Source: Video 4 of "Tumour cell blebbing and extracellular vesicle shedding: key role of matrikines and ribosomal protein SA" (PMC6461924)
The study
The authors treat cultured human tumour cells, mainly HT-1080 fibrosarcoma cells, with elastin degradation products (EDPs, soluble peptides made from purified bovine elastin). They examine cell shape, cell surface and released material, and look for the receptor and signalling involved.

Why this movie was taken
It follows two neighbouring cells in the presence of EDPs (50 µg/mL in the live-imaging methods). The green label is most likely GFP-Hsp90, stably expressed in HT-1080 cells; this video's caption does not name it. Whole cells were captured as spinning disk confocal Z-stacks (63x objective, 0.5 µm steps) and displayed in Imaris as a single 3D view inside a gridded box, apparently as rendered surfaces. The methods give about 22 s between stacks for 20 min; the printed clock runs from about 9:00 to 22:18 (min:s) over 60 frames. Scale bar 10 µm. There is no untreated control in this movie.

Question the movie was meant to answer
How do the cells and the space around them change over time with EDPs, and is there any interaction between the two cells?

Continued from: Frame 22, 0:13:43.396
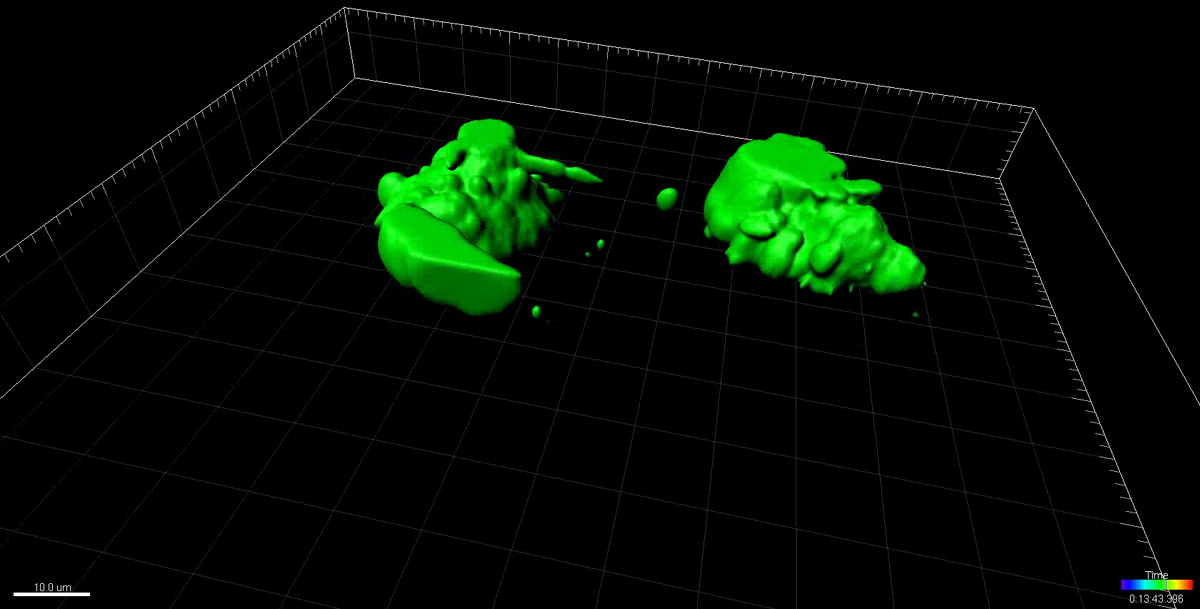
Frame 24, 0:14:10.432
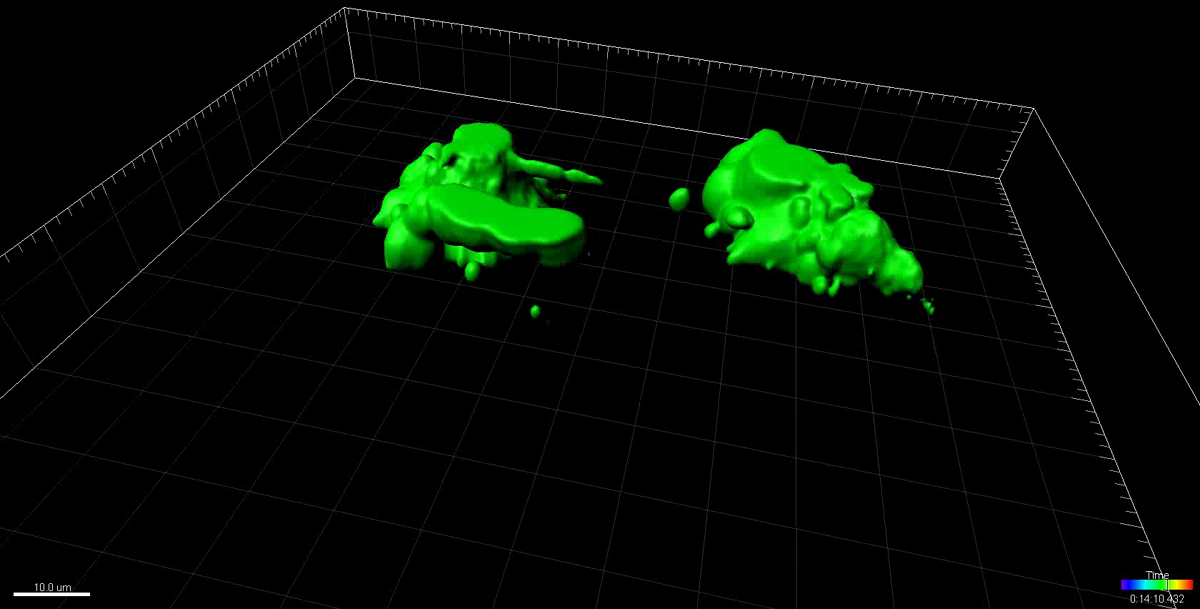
The left cell's giant bleb keeps travelling around its flank toward the neighbour's side, still compatible with circus-like movement. By 13:57 it separates into an upper shelf and a lower fin. The fin then draws in, while the shelf becomes a smooth tongue reaching about 8 µm farther along. The tongue lies along the top of the imaged volume and overhangs the base, so cytoplasm is flowing high on the cell, away from the substrate. Cortex may be re-forming behind the flow while membrane peels ahead, although motion during stack scanning may exaggerate the split. Beneath the overhang a small bud reappears where the earlier one stood, so the bulge had only hidden it.

The nearer of the two bodies beside the left cell disappears at 14:10. The tongue stops about 1 µm short of its place and does not cover it. Its rendered size had already shrunk by about a third since the start, so it may simply have faded below threshold.

The right cell briefly inflates a smooth bleb at its neighbour-facing base, then pulls it back by 14:10 as its upper end broadens. Its rear finger also shortens, so it was transient.

The shed body drifts about 1.5 µm closer to the right cell, leaving roughly 2 µm, while the slender process does not advance. Fragments beyond the tapered end reappear but change position without visible release.

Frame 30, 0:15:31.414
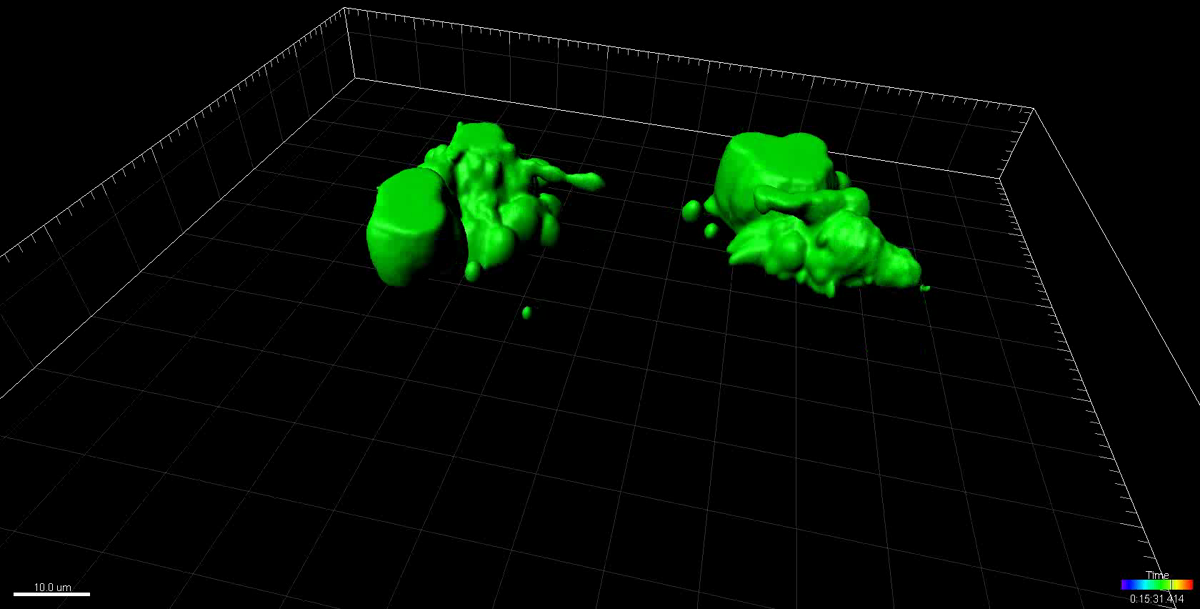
The left cell draws its giant bleb back the way it came, so the sweep was a reversible excursion rather than sustained circus movement. The tongue holds most of its reach until 14:24, retracts sharply by 14:37, and by 15:31 its cytoplasm probably fills a smooth bulge about 10 µm wide on the far side, still flat-topped where the stack ends. A deep cleft separates this from the body, leaving only a narrow visible bridge; cortex contracting there could be confining the bulge, but the cell has not shed it. Small blebs swell on the vacated neighbour-facing flank, and the basal bud stays in place, supporting anchorage. The body that vanished beside the left cell does not return as the tongue withdraws, so the tongue had not been hiding it.

The right cell shrinks and crumples its upper end by 15:18, then reinflates it into a broad dome within 13 s. A persistent crease below may mark contractile cortex.

The slender process swells at its tip without lengthening. The shed body edges closer to the right cell, nearly touching it at 15:18, but a small gap remains. By 15:31 it hovers just beyond the right cell's fixed knob, which again stands clear as the margin draws back. The two are separate objects, and neither uptake nor contact is established.

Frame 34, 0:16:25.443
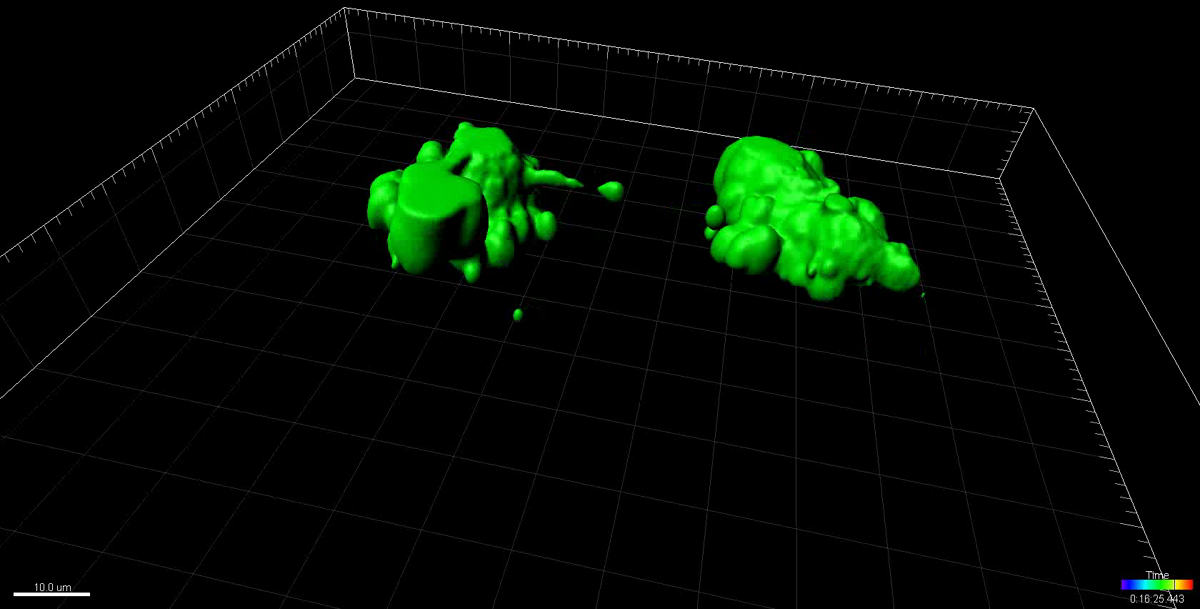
The left cell appears to shed a second body from the same slender process, so regrowth and tip release now look repeatable. The process first stretches about 2 µm toward its neighbour while its tip stays swollen. Its neck thins to a beaded thread by 16:11, and by 16:25 a body about 3 µm wide lies beyond a clear gap, still pointed back toward the stump. Tension-driven pearling probably breaks the neck again, although an unrendered tether may remain.

The first shed body keeps moving toward the right cell and by 16:25 overlaps its near edge, just above the smaller fixed knob. Blebs inflating on that cell's near side help close the gap, but this single view could hide a separation, and no uptake is visible.

The left cell's large bulge swings back toward its front and rejoins the body broadly as smaller blebs swell behind it, so the cleft did not sever it. In the right cell, the upper dome shrinks, several rounded blebs swell below it and the crease largely disappears, making a stable contractile band unlikely.

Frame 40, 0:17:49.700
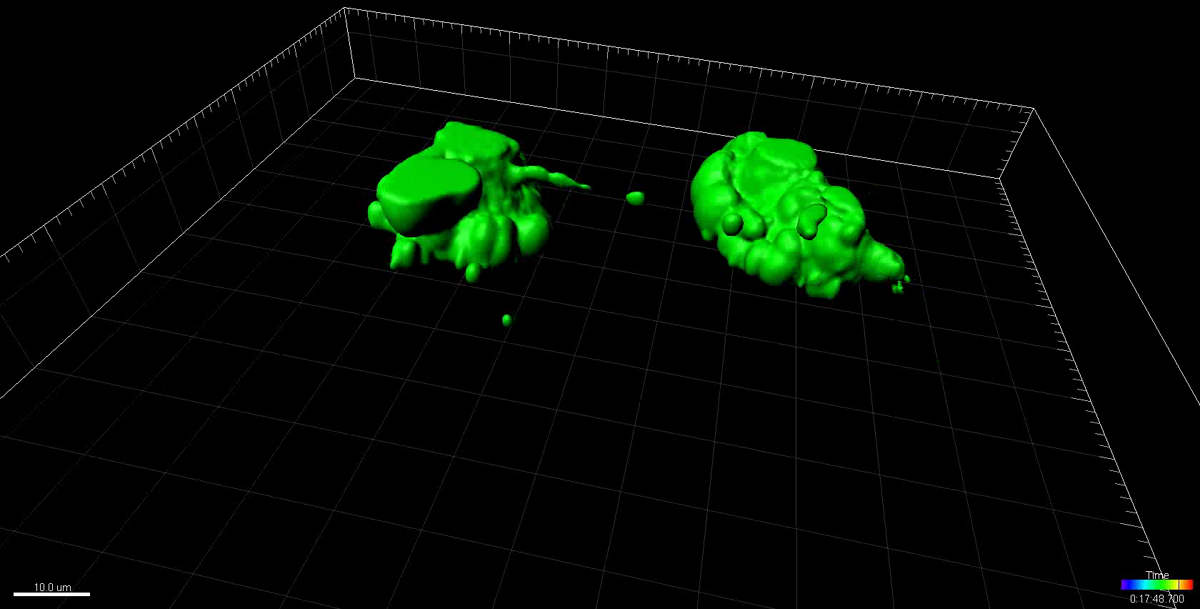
The second shed body repeats the first one's behaviour, strengthening the case for tip release. It stays pointed back toward the left cell until about 17:19, while the slender process follows, sharpening and extending almost 2 µm. The body then rounds up, shrinks from nearly 3 to about 2 µm across and pulls ahead, widening the gap to roughly 5 µm by 17:48. An unrendered tether probably held on after the visible break, then gave way; drift could explain the travel itself.

The first body now overlaps the right cell, which has bulged toward it. It keeps a distinct round outline for over a minute yet moves on by 2–3 µm, past the stationary knob at that edge. It is therefore not firmly held there: it may ride on the cell's surface or pass in front of it, and neither fusion nor uptake is visible.

The left cell withdraws the lower part of its large bulge, leaving an overhanging, flat-topped lobe as blebs swell beneath it; cytoplasm probably shifted between them. The right cell's upper end widens, shrinks and widens again. A piece about 3 µm long beside its tapered end looks detached at 17:06 only, so it was probably a lobe on a neck too thin to render. Fragments near that end still come and go without visible release.

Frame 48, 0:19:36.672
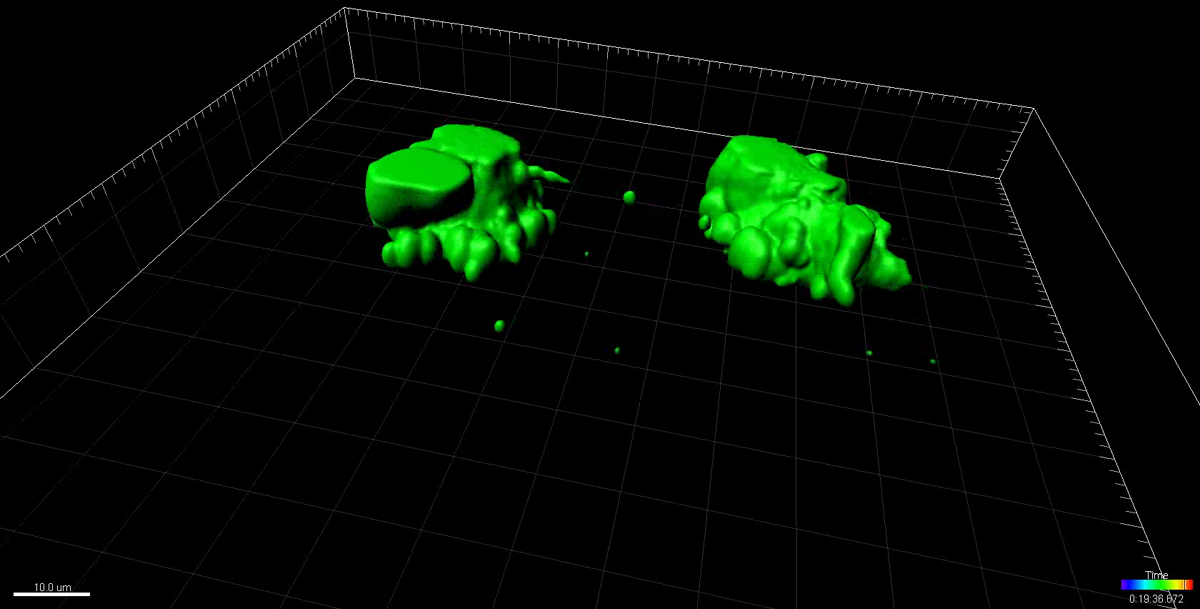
The left cell apparently releases a third body from the same process, so tip shedding is now a repeating cycle. The process refills at its tip and advances about 2 µm by 18:42; by 18:55 a pointed body lies beyond a clear gap, and the stump then draws back. Tension-driven pearling remains the likely cause. The new body rounds up at only about 1.6 µm across, smaller than the earlier two, and moves toward the right cell.

The second body, now about 1.5 µm across, reaches that cell's edge at 19:23–19:36, close to the fixed knob, which the withdrawn margin leaves standing alone at 18:02. A round outline matching the first body can be followed, with brief merging into blebs, until about 19:09, some 6 µm farther across the right cell's near side. It keeps travelling rather than docking, although this view cannot tell riding on the surface from passing in front. Their shared route could reflect a local current or an unrendered fibre. The body below the left cell creeps about 1 µm the other way, which argues against uniform drift.

The right cell lengthens its stalked protrusion into a ridge roughly 10 µm long that outlasts surrounding blebs, perhaps because cortex supports it. The left cell broadens its flat-topped lobe as small blebs cycle beneath. The scattered specks at 19:36 sit at or near places where specks appeared before, so they are probably fixed spots flickering at threshold rather than new release.

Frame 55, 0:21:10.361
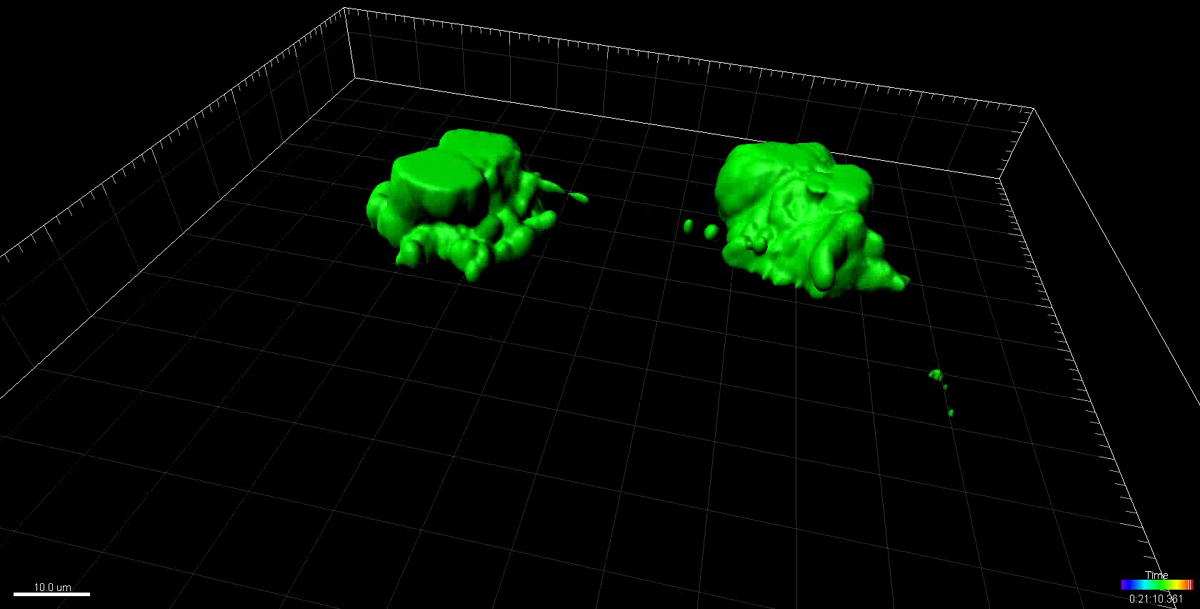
The left cell begins a fourth round of tip shedding, but this one suggests the visible break is not always complete. Its slender process lengthens to a thin thread by 20:16, refills by 20:43, and at 20:57 a pointed body lies beyond a gap. By 21:10 that gap has almost closed, so a thread too thin to render probably still links them. Some earlier "releases" may likewise have begun as tethered beads.

The third body, about 1.5 µm across, travels roughly 8–10 µm toward the right cell without touching it. The second body moves past the fixed knob and by 20:43 appears as a small round outline about 4 µm farther across the near side, over a bleb. It then becomes hard to tell from small knobs there, which could be bodies or retraction remnants. As that cell's margin withdraws after 20:43, the knob stands clear again in the place it has held from the start, so it belongs to the neighbour and is not a captured body.

The right cell meanwhile broadens its upper end and adds a far-side lobe, while its ridge shortens but persists. The left cell's flat-topped lobe shrinks. The body below it disappears by 20:57, its fate unknown.

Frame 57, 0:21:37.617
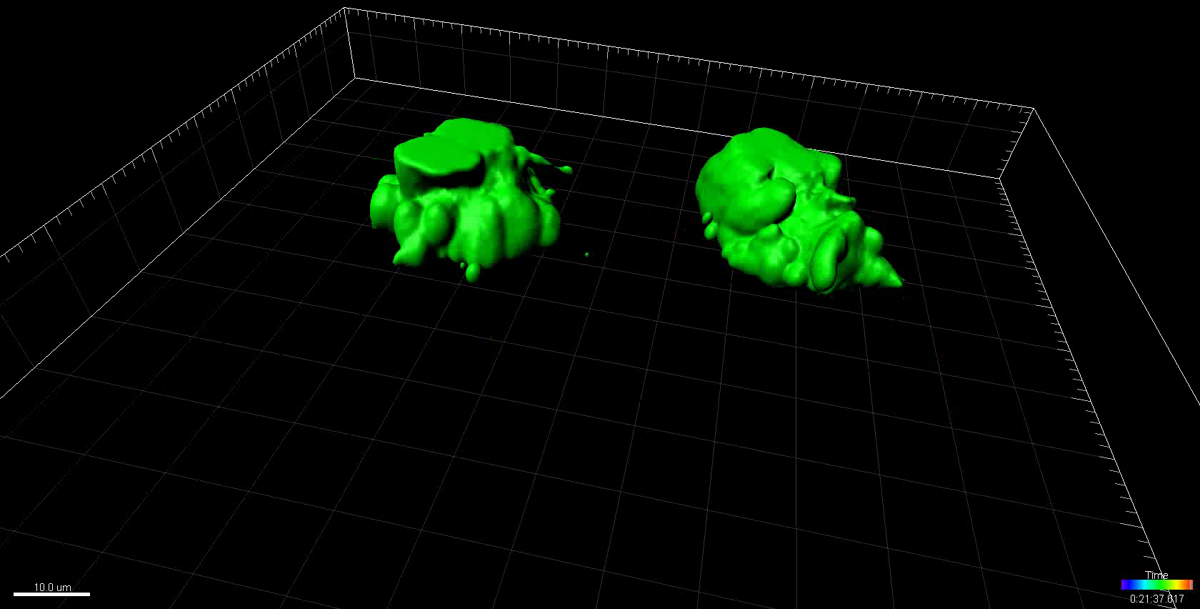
The left cell takes its fourth bead back instead of releasing it. By 21:23 the bead has rejoined a thick, pointed process whose tip has retreated about 2 µm, and by 21:37 the neck has thinned again behind a small bulb. A thread too thin to render probably joined them, so the break seen at 20:57 was not a release, and pearling on this process is at least partly reversible.

The third body moves nearly 3 µm and by 21:37 lies just above the right cell's stationary knob, against the cell margin. That cell largely closes the gap itself: its upper end shrinks slightly by 21:23, then inflates smooth blebs and pushes its near side out about 2–3 µm. The body keeps a distinct outline, so apparent contact does not establish attachment or uptake.

The left cell fills its base with broad, side-by-side lobes as its overhanging lobe thins, suggesting cytoplasm drained downward. The basal bud stays put, supporting anchorage. The fragments beyond the right cell vanish again.

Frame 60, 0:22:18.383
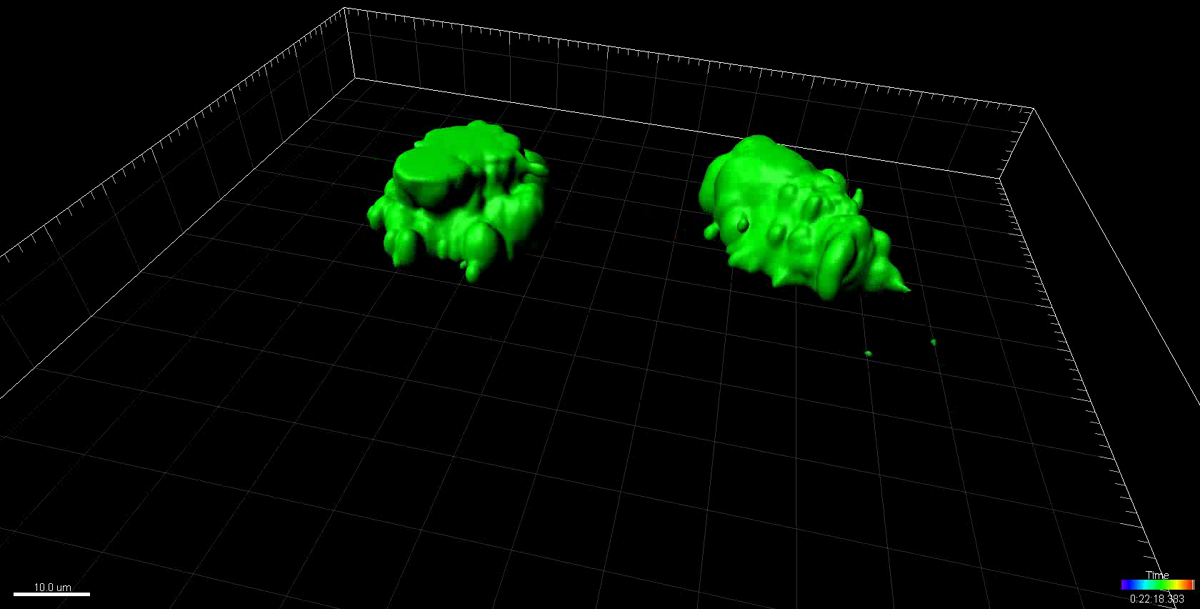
The left cell pulls back its slender process without releasing a fourth body. The tip retracts about 4 µm by 21:51, then remains a short bulb against the flank, so its cytoplasm probably drains back into the cell. The cell also crumples its broad base lobes into ridges, and a new rounded bleb swells above the stationary basal bud by 22:18. Its flat-topped lobe, which descends from the giant bleb of 13:29, has shrunk but never been fully withdrawn.

The right cell shifts its bleb from the upper near side to the base by 21:51, withdraws that flank by 22:05, then refills it amid many small blebs. Its edge knob stays fixed throughout, as it has since the start, so it is probably tied to the substrate. The third body instead slides 4–5 µm across the cell's near side at a fairly even pace while the flank beneath it retreats and returns. That steady course fits drift, or transport along a fibre, better than capture, and neither fusion nor uptake is shown.

By its end, the movie supports persistent blebbing and repeated passage of bodies toward and across the neighbour, but neither transfer of contents nor a direct cell-to-cell bridge. The few specks beyond the right cell occupy earlier speck sites and have no visible source. Without an untreated control, EDPs cannot be named as the cause.

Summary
Both HT-1080 cells behave as pressurized, blebbing cells throughout. Their actomyosin cortex probably contracts and drives cytoplasm out where it is weak, then re-forms and pulls each bleb back. Many blebs rise and collapse within about 13–60 s, and outflow switches between the front and far side of the process-bearing cell (9:13–11:42). That cell inflates a giant bleb at 13:29, sweeps it around its flank by 14:10, then draws it back by 15:31. The remaining flat-topped lobe outlives every small bleb and persists, shrinking, to the end. Its neighbour repeatedly inflates and shrinks its upper end.

The slender process, about 10 µm long at first, repeatedly thins and beads. Cytoplasm-containing bodies appear beyond it by 12:09, 16:25 and 18:55, then move toward the neighbour. The first stays near 3 µm wide, the second shrinks from about 3 to 1.5 µm, and the third is about 1.5 µm once rounded. A fourth separates at 20:57 but rejoins by 21:23, so visible gaps can hide tethers. By 22:18 the process is a short bulb. Neither cell visibly spreads or travels far.

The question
The movie answers this partly. Cell-shape change is clear (9:00, 11:15, 13:29 and 22:18), and bodies cross the space between the cells (13:29, 17:48, 20:43). Interaction is less certain. No continuous bridge forms. Each body reaches the neighbour's near edge (16:25, 19:36, 21:37) and then keeps moving across its near side for several micrometres instead of stopping, without visible fusion or uptake. A single view cannot separate riding on the cell from passing in front of it.

A round knob about 2 µm wide at the neighbour's near edge could be mistaken for a captured body. It holds the same place from 9:00 to 22:18, covered and uncovered by passing blebs, so it belongs to that cell or its substrate. Specks beyond the neighbour's tapered end recur along one line about 15 µm long, which fits a faint thread or residue better than vesicles building up.

There is no untreated control here. In other work only 0–5% of untreated HT-1080 cells bleb spontaneously [PMC10778383], and the paper's companion recording of an untreated cell shows it spread and ruffling. Two blebbing cells therefore fit an EDP effect, but this movie cannot establish one.

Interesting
1. One process repeatedly makes bodies, and at least one returns. This could be tension-driven pearling, with release depending on tether rupture. I am fairly confident of the repetition, less of complete severance. A membrane dye with actin and tubulin markers would reveal tethers; photobleaching one bead would test whether its cytoplasm stays connected.

2. Three bodies follow nearly the same route, while another body below the left cell creeps about 11 µm the opposite way before vanishing. Uniform flow is therefore unlikely; a fine fibre or a local current could guide them. Confidence is moderate for the shared route, low for its cause. Tracer beads would measure flow, and membrane or matrix labels could show a fibre; labelling the two cells differently would test transfer and uptake.

3. The giant bleb moves around the cell's flank, reverses without detaching (13:29–15:31) and leaves a lobe lasting almost nine minutes from its start. Cortex may peel ahead and reassemble behind, then reverse, and may fail to retract the remainder; other cells can also form large blebs that do not retract [PMC9337749]. I am confident of the excursion and persistence, unsure of the cause; the lobe is cut off at the top of the stack, so its volume is unknown. Faster, taller imaging of membrane, actin and myosin, with ROCK or myosin inhibition, would test this.

